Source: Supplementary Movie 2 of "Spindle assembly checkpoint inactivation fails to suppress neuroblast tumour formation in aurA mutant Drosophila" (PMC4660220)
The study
The authors examine cell division in neuroblasts (neural stem cells) of Drosophila larval brains carrying mutations in the kinase Aurora A (aurA) or in sas-4, with or without a working spindle assembly checkpoint, the system that monitors chromosome attachment before anaphase.

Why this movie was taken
It follows checkpoint signalling in a living neuroblast with the allele combination aurA14641/aurA17961, which is less severe than the null; a wild-type neuroblast is the comparison in another movie. Third-instar brains were dissected and imaged by spinning disk at 25 °C; frames are maximum-intensity projections of Z series taken every 30 s. GFP-Mad2 reports the checkpoint protein Mad2, used to monitor kinetochore attachment and checkpoint state; RFP-histone H2A marks chromosomes. Panels, judged from their appearance: left, GFP-Mad2; middle, RFP-histone H2A; right, merge (Mad2 green, histone red). The printed clock (min:s) runs from -03:00 to 30:00; in the matching figure, 00:00 is nuclear envelope breakdown. The scale bar length is not stated for the movie (10 µm in the matching figure). Neighbouring cells are also in view.

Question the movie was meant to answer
Where is Mad2 through division in this mutant, and how do its changes relate in time to chromosome behaviour?

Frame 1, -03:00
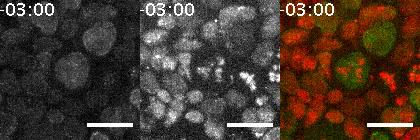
The central neuroblast is in late prophase, with its envelope apparently still closed: GFP-Mad2 fills a rounded, sharply bounded compartment about 7 µm across (if the bar is 10 µm), which is probably the nucleus, and histone H2A already marks separate, condensed chromosome clumps inside it. No Mad2 spot stands out on the chromosomes, so kinetochore recruitment is not yet detectable, fitting a clock three minutes before envelope breakdown.

In other dividing cells, Mad2 is held in the nucleus and at its envelope until breakdown, then binds unattached kinetochores. There it is converted into a form that helps block the APC/C, delaying anaphase; as microtubules attach, Mad2 leaves and the block decays. Aurora A promotes centrosome maturation and spindle assembly, so weakening it should slow attachment and prolong Mad2's stay. The movie tests whether Mad2 eventually clears in this hypomorph, and how soon anaphase follows.

The neighbours offer internal comparisons. An adjacent large cell has nuclear Mad2 but diffuse histone, so it is probably in interphase or very early prophase. Another, already in mitosis, carries a compact, bar-like chromosome mass with a faint excess of Mad2 on it, suggesting that some of its kinetochores are still signalling. A third, cut by the edge of the field, has scattered condensed chromosomes with clearer Mad2 on them. The smaller nuclei around them are probably progeny.

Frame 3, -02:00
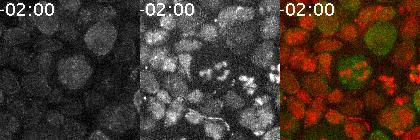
The neuroblast is still in late prophase, with its nuclear barrier apparently intact two minutes before breakdown. Mad2 stays in the same rounded, sharply bounded compartment and has not spilled into the cytoplasm. No Mad2 focus persists on the chromosomes beyond the noise, so kinetochore loading is still not detectable. The condensed chromosomes shift within this space: the clumps on one side re-form as a curved group, while another stays apart. Without a spindle inside a closed nucleus, this is probably condensation plus jostling, perhaps through attachments to the envelope pushed by cytoplasmic microtubules, rather than congression.

The neighbouring mitotic cell changes more. Its chromosome mass loosens from a compact bar into an irregular, lobed cluster, without separating into two sets, and it keeps its faint Mad2. Both fit a cell whose chromosomes are not yet all stably attached, although rotation of the mass could also change its outline. The adjacent large cell keeps its nuclear Mad2 and diffuse histone.

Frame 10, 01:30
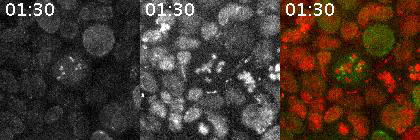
The neuroblast has entered prometaphase, and its kinetochores are now recruiting Mad2. Diffuse Mad2 in the former nuclear compartment fades and its sharp edge softens, as expected when the envelope becomes permeable. The adjacent interphase-like cell keeps its nuclear Mad2, which argues against bleaching or focus drift. Faint Mad2 points are visible around breakdown, but clear foci on or beside the chromosomes build up mainly from 01:00 to 01:30. These foci probably mark unattached kinetochores generating the signal that inhibits the APC/C. Residual Mad2 still fills the spindle region, perhaps held by the remnant membranes that surround spindles in fly cells.

The chromosomes stay scattered in several groups, with no plate. This early, that would be normal even in wild type, so it does not yet reveal an Aurora A defect.

The neighbouring mitotic cell's chromosome mass alternates between compact and lobed, so its shape alone is weak evidence of misalignment. Its faint chromosomal Mad2 is still detectable but weaker than at the start, suggesting that its last kinetochores are attaching.

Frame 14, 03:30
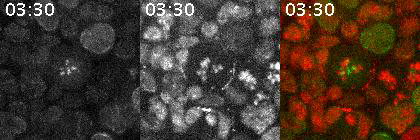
The neuroblast's checkpoint signal is still building in prometaphase: its kinetochores carry more Mad2 in total at 03:00-03:30 than at 01:30, so many are probably still unattached 3.5 minutes after breakdown. The foci also change position. Spread among the chromosome clumps at 01:30, they draw together by 02:00-02:30 and by 03:30 form a tight cluster on the inner side of two unequal chromosome groups. Kinetochores thus seem to face a common centre, with the arms outward. Early microtubule capture would do this, as would a spindle whose poles are close together, plausible with weak Aurora A; without a tubulin marker, I can't separate these. No metaphase plate has formed.

The diffuse Mad2 around the chromosomes fades further, by loading onto kinetochores, dispersal into the cytoplasm, or both, while the interphase-like neighbour retains its nuclear pool.

The neighbouring mitotic cell keeps one chromosome mass, without anaphase, and its faint chromosomal Mad2 continues to fade. Thin histone-channel threads outside the neuroblast's chromosomes jump between frames and lack Mad2, so I do not count them as its chromosomes.

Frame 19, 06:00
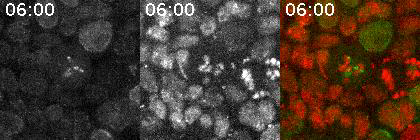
The neuroblast is still in prometaphase six minutes after envelope breakdown, with its checkpoint signal at full strength. Several kinetochores keep Mad2, so some probably still lack stable microtubule attachment and continue to inhibit the APC/C. Total kinetochore Mad2 holds high and peaks around 05:00-05:30; the slight fall at 06:00 is a single frame. The foci redistribute: the tight cluster opens from about 04:30, and by 05:30-06:00 most foci form a short row along the inner side of the chromosomes, with one set apart on the far side of the larger group.

The chromosomes remain in two unequal groups, shifting without forming a plate. Kinetochores are probably being captured and pulled by microtubules without balanced attachment to both poles. Slow assembly of a weak spindle would explain this, but spindle rotation could contribute to the rearrangement.

The neighbouring mitotic cell now holds a bar-like chromosome mass from 04:30 onward, probably an aligned plate seen edge-on. Its chromosomal Mad2 sinks to the cytoplasmic level between about 04:00 and 05:00, just as the bar appears, so alignment and Mad2 loss seem to go together there.

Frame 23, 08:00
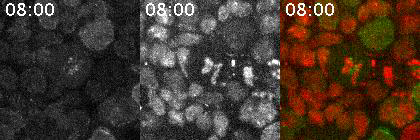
The neuroblast remains in prometaphase eight minutes after envelope breakdown, with its checkpoint still engaged: several kinetochores carry Mad2 at every time point. Their total Mad2 has begun to fall, to roughly two thirds of its 05:00-05:30 peak from 06:30 onward, while the Mad2-rich neighbouring nucleus and the neuroblast's own diffuse pool stay level, so this is not bleaching. The number of foci does not drop; they become dimmer and more tightly gathered, and the outlying one no longer stands apart. Many kinetochores are probably shedding part of their Mad2 as microtubules begin to attach.

The chromosomes reorganise without congressing. The smaller group extends from a clump into an oblique bar by 07:30-08:00, while the larger stays compact and lobed. The two sets lie side by side, with Mad2 between them and along their inner sides. I do not read this as anaphase, because the sets are unequal, were already separate, and retain Mad2. Partial alignment on a weak or poorly bipolar spindle would fit. The wild-type neuroblast of the companion Mad2 movie enters anaphase at about 07:30, but other wild-type neuroblasts average 9.6 minutes (PMC4058087), so a delay is not yet certain.

The neighbouring mitotic cell keeps its bar-like plate, which tilts and looks shorter by 08:00, without Mad2 foci or anaphase.

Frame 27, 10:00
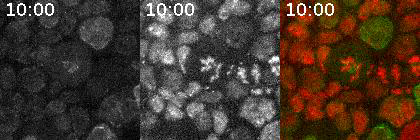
The neighbouring mitotic cell enters anaphase while the neuroblast remains in prometaphase. The neighbour's plate broadens by 08:30, splits into two parallel sister sets by 09:00, and the sets move steadily apart through 10:00. This confirms the aligned-plate reading and implies that separase has cut cohesin, following APC/C activation. If it shares the genotype, this mutant can still align and segregate chromosomes. Its faint chromosomal Mad2 had been lost by about 05:00, so anaphase followed roughly four minutes after loss, the order expected of checkpoint silencing. It had been in mitosis for at least 11 minutes.

The neuroblast's kinetochores keep Mad2, so its checkpoint probably still holds ten minutes after breakdown. The signal continues to decline, to somewhat under half its peak by 09:30-10:00, while the foci stay clustered between the chromosome groups. By 10:00 they look more streak-like. In wild-type neuroblasts Mad2 streams from kinetochores toward the poles during prometaphase (PMC4058087), which could produce both the streak and the decline, but one noisy frame cannot establish it. The lobed group and its oblique companion shift without forming a plate, making a mitotic delay more likely.

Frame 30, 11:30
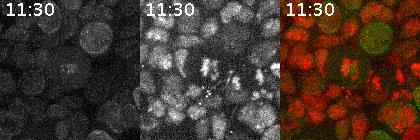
The neuroblast is still held in prometaphase at 11:30, with Mad2 on its kinetochores in every frame, so attachment is probably still incomplete and the APC/C inhibited. The foci stay dim and clustered; at 11:30 they resolve into several points, perhaps two short rows between the chromosome groups. Their total signal stays at about 40% of its peak, slightly below its 10:00 level, while the number of foci hardly changes. Mad2 is therefore leaving gradually, probably as many kinetochores gain partial or unstable attachments.

The chromosomes draw into two more compact, nearly parallel bars by 11:30. They resemble early anaphase, but the gap does not widen steadily and Mad2 persists between them. More likely, they are being gathered by a spindle that has not yet balanced them on one plate, or they form a ring-like arrangement seen from an angle. Either fits slow spindle assembly with weak Aurora A.

The neighbour provides the contrast: its sister sets keep moving apart, from about 3 to 5 µm, and each compacts, consistent with late anaphase approaching telophase.

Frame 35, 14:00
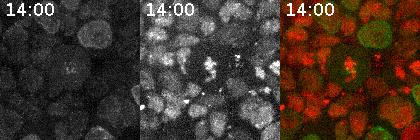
The neuroblast is still held in prometaphase 14 minutes after breakdown, with dim Mad2 foci in every frame, so its checkpoint probably still holds. The foci shift between a tight spot and a few separate points without clearing, and their total stays level at about 30% of its peak. The chromosomes reorganise instead: the two bars join into a ring-like outline by 12:00-12:30, and from 13:00 one side gathers into a dense mass trailing a curved, hooked tail. That rules out the resemblance to anaphase at 11:30 and supports the ring reading. Most chromosomes are probably being drawn together while several remain poorly attached or unevenly pulled, as on a weak spindle; spindle rotation could contribute.

The adjacent Mad2-rich nucleus loses its round shape from 12:30, becoming flattened or indented on one side, while its Mad2 stays inside and its histone diffuse. Cytoskeletal forces or prophase centrosomes might be pressing on it, but mitotic entry is not shown.

Of the dividing neighbour's two chromosome sets, the one that moved toward the neuroblast dims and is lost against a diffuse nucleus by 13:00-13:30, probably by leaving the imaged depth, so the end of their separation cannot be judged. Its sister stays compact.

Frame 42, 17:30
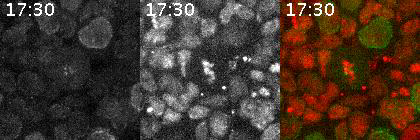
The neuroblast is still in prometaphase at 17:30, but its chromosomes are approaching a plate and its checkpoint signal is weakening slowly. The dense mass and its hooked tail stay connected, then narrow by 17:30 into one oblique, irregular bar about 2.5 µm wide, consistent with late congression on a slowly built spindle. A change in viewing angle could contribute, and no sister sets separate. Kinetochore Mad2 falls to about a quarter of its peak. It dips at 15:30-16:30 and is a little stronger at 17:00, but several dim foci remain beside the chromosomes in every frame. The decline therefore comes mainly from dimmer foci rather than fewer: many kinetochores may be partly attached, or each spot may merge several. Even weak remaining signals can delay the APC/C in other cells.

The Mad2-rich neighbour's nucleus loses its flattened side without becoming fully round and keeps its Mad2 inside, which weakens my suggestion of prophase indentation; its histone is still mostly diffuse. Near the field edge, one compact chromosome set from the earlier division becomes smoother, rounder and dimmer, consistent with telophase decondensation. The cell cut by the field edge, which carried Mad2 at the start, still has condensed chromatin but no longer visible Mad2.

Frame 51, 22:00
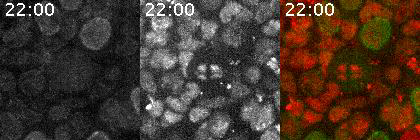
The neuroblast satisfies its checkpoint and enters anaphase about 21:30 after envelope breakdown. Its kinetochore Mad2, still spread over several dim foci at 18:00, drops steeply within a minute, is barely detectable at 19:00 and is gone by 19:30-20:00. Meanwhile the ragged chromosome bar tightens at 18:30 into a narrow plate about 2 µm wide, so late congression and Mad2 loss go together, as expected if the last kinetochores gain stable attachment. The neighbouring nucleus keeps its Mad2, which argues against bleaching.

The plate holds for about a minute and a half without Mad2, opens into a ring-like box at 21:30 and has split into two parallel, similar-sized sister sets 2.7 µm apart by 22:00. This lag probably covers decay of the inhibitory complex and APC/C-driven destruction of securin and cyclin B. In wild-type neuroblasts cyclin B starts to fall 2.9 minutes before anaphase (PMC4058087), which here would be about 18:30, as Mad2 drops. No chromatin visibly lags between the sets. Wild-type neuroblasts average 9.6 minutes to anaphase (PMC4058087), so this cell is clearly late: weakened Aurora A seems to delay attachment without preventing checkpoint silencing.

The earlier division's daughter nucleus keeps rounding, swelling and dimming, and takes up faint Mad2 from about 21:00, supporting telophase. The Mad2-rich neighbour's histone begins to look grainier.

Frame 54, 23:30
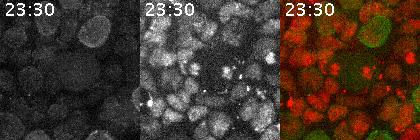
The neuroblast moves through mid to late anaphase, its sister sets pulled quickly apart on a spindle that now works despite weakened Aurora A. Their separation grows in every frame, from 2.7 to 6.9 µm, at about 3 µm per minute until 23:00 and slightly more slowly afterward. Each set shrinks from a bar into a compact clump, probably as chromosomes converge toward a pole; spindle elongation probably contributes, but without a tubulin marker its share is unknown. No chromatin bridge or consistent laggard appears between the sets; the bright histone specks beyond one set jump between frames.

Mad2 stays off the chromosomes and only diffuse across the cell, so the checkpoint shows no sign of re-engaging. One set ends closer to the edge of this diffuse pool, perhaps anticipating unequal division, but no furrow is resolved.

The Mad2-rich neighbour's nucleus becomes somewhat elongated while retaining its Mad2. Its histone is now patchier than it was earlier, so its chromatin may be starting to condense, but no separate chromosomes are visible.

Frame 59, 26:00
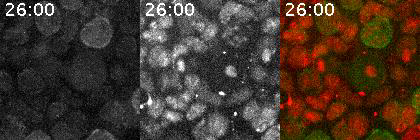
The neuroblast completes segregation and passes from late anaphase into early telophase, probably dividing asymmetrically as a normal neuroblast does. The sister sets move about half as far apart again, to nearly 11 µm, quickly until 24:30 and then more slowly; most of the late travel is by one set. That set ends outside the diffuse Mad2 pool, while the pool rounds up around the other. This strengthens the hint of unequal division: the cytoplasm has probably been partitioned into a large neuroblast daughter and a small ganglion mother cell, although no furrow is resolved.

The large daughter's chromatin becomes smoother, slightly broader and dimmer, consistent with the start of decondensation, while its sister stays brighter and narrower. Mad2 returns to neither set, and nuclear re-import is not yet visible.

The Mad2-rich neighbour's nucleus keeps a smooth, sharply bounded Mad2 pool while its histone grows patchier, gathering into curved strands by 25:30-26:00. It is probably condensing its chromatin in early prophase with the envelope still closed, although separate chromosomes are not yet resolved.

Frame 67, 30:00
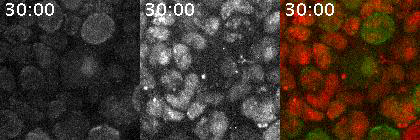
The neuroblast leaves mitosis, and its large daughter rebuilds a nucleus that takes Mad2 back in. The daughter's chromatin rounds up, swells and dims steadily from 26:30, as expected when decondensing chromosomes spread the same histone through a larger volume. Mad2 stays diffuse in the cytoplasm through 28:00, begins to concentrate over this nucleus at 28:30, and is clearly enriched there from 29:00, reaching more than one and a half times the cytoplasmic level by 29:30. Re-import thus starts about seven minutes after anaphase began; in the wild-type companion cell it is visible after about four. It forms one diffuse patch rather than foci, so this is probably re-import through a resealed envelope, not renewed checkpoint signalling. The small daughter's chromatin also expands and dims but stays brighter, and then abuts another nucleus, so its own Mad2 uptake cannot be judged.

The Mad2-rich neighbour keeps its nuclear Mad2 sharply bounded while its histone resolves into increasingly distinct clumps, strengthening the reading of a prophase nucleus with a closed envelope.

In this hypomorph, then, Mad2 persisted on kinetochores until roughly 19 minutes, cleared as the plate tightened, and anaphase followed within about two and a half minutes: a delayed but satisfiable checkpoint.

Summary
Unattached kinetochores recruit Mad2 and help generate the signal that restrains the APC/C; attachment ends recruitment and permits anaphase. Here, Mad2 stayed in the prophase neuroblast's nucleus until envelope breakdown, and clear foci formed on the chromosomes by 01:00-01:30. The foci gathered centrally by 03:30, with chromosomes outward, and their total Mad2 peaked at about 05:00-05:30. It then declined slowly, to about 40% by 10:00-11:30 and a quarter by 17:30, mainly through dimmer rather than fewer foci, while the chromosomes passed through unequal groups, paired bars (11:30), a ring-like arrangement and one ragged mass. This is probably slow spindle assembly and attachment under weak Aurora A, although the spindle is unlabelled. Between 18:00 and 19:00 the remaining Mad2 fell steeply as a narrow plate formed; none was detectable by 19:30-20:00. The plate opened at 21:30, and the sister sets moved to nearly 11 µm apart by 26:00 without visible lagging chromatin. The division was probably unequal. The larger daughter's chromatin then decondensed, and Mad2 accumulated over its nucleus from 28:30, probably by re-import. Anaphase was thus late but orderly.

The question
Mad2 is nuclear in prophase (-03:00), on kinetochores through prometaphase (03:30, dimmer at 11:30), undetectable there by 20:00, diffuse in anaphase (22:00) and nuclear again by 30:00. Its kinetochore signal lasts while chromosomes remain unaligned and disappears as the plate tightens; anaphase follows about two minutes after complete loss. The mutant cell can therefore engage and satisfy its checkpoint. It is late: anaphase comes at 21:30, against about 07:30 in the wild-type companion movie and an average of 9.6 minutes in wild-type neuroblasts (PMC4058087). The movie answers location and timing clearly for this one cell. It answers the cause only partly: noise makes the last focus hard to time, microtubules are unmarked and APC/C activity is inferred.

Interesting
First, kinetochores cluster inward at 03:30, and the chromosomes later form a ring-like outline. The spindle may pass through a short or nearly monopolar stage before becoming bipolar. Confidence is moderate for the arrangement, low for the cause; image tubulin and centrosomes alongside Mad2.

Second, kinetochore Mad2 declines for more than ten minutes before anaphase, yet anaphase waits until the last of it is lost. A neighbouring mitotic cell gives the same order: its faint chromosomal Mad2 fades by about 05:00 as its plate forms, and it enters anaphase around 09:00. The checkpoint may hold on a small remaining signal, or a few unattached kinetochores may be hidden among partly attached ones. Confidence is high for the decline, low for the reason; mark kinetochores and cyclin B with Mad2, and test whether removing Mad2 brings anaphase forward.

Third, late anaphase appears unequal: by 26:00 one chromosome set lies outside the rounded, Mad2-containing cytoplasm. Size asymmetry may survive partial Aurora A loss, although fate asymmetry need not, since aurora A mutants mis-segregate Numb (PMC6359016). Confidence is moderate; label the membrane, aPKC and Numb, and compare hypomorph, null and wild type.

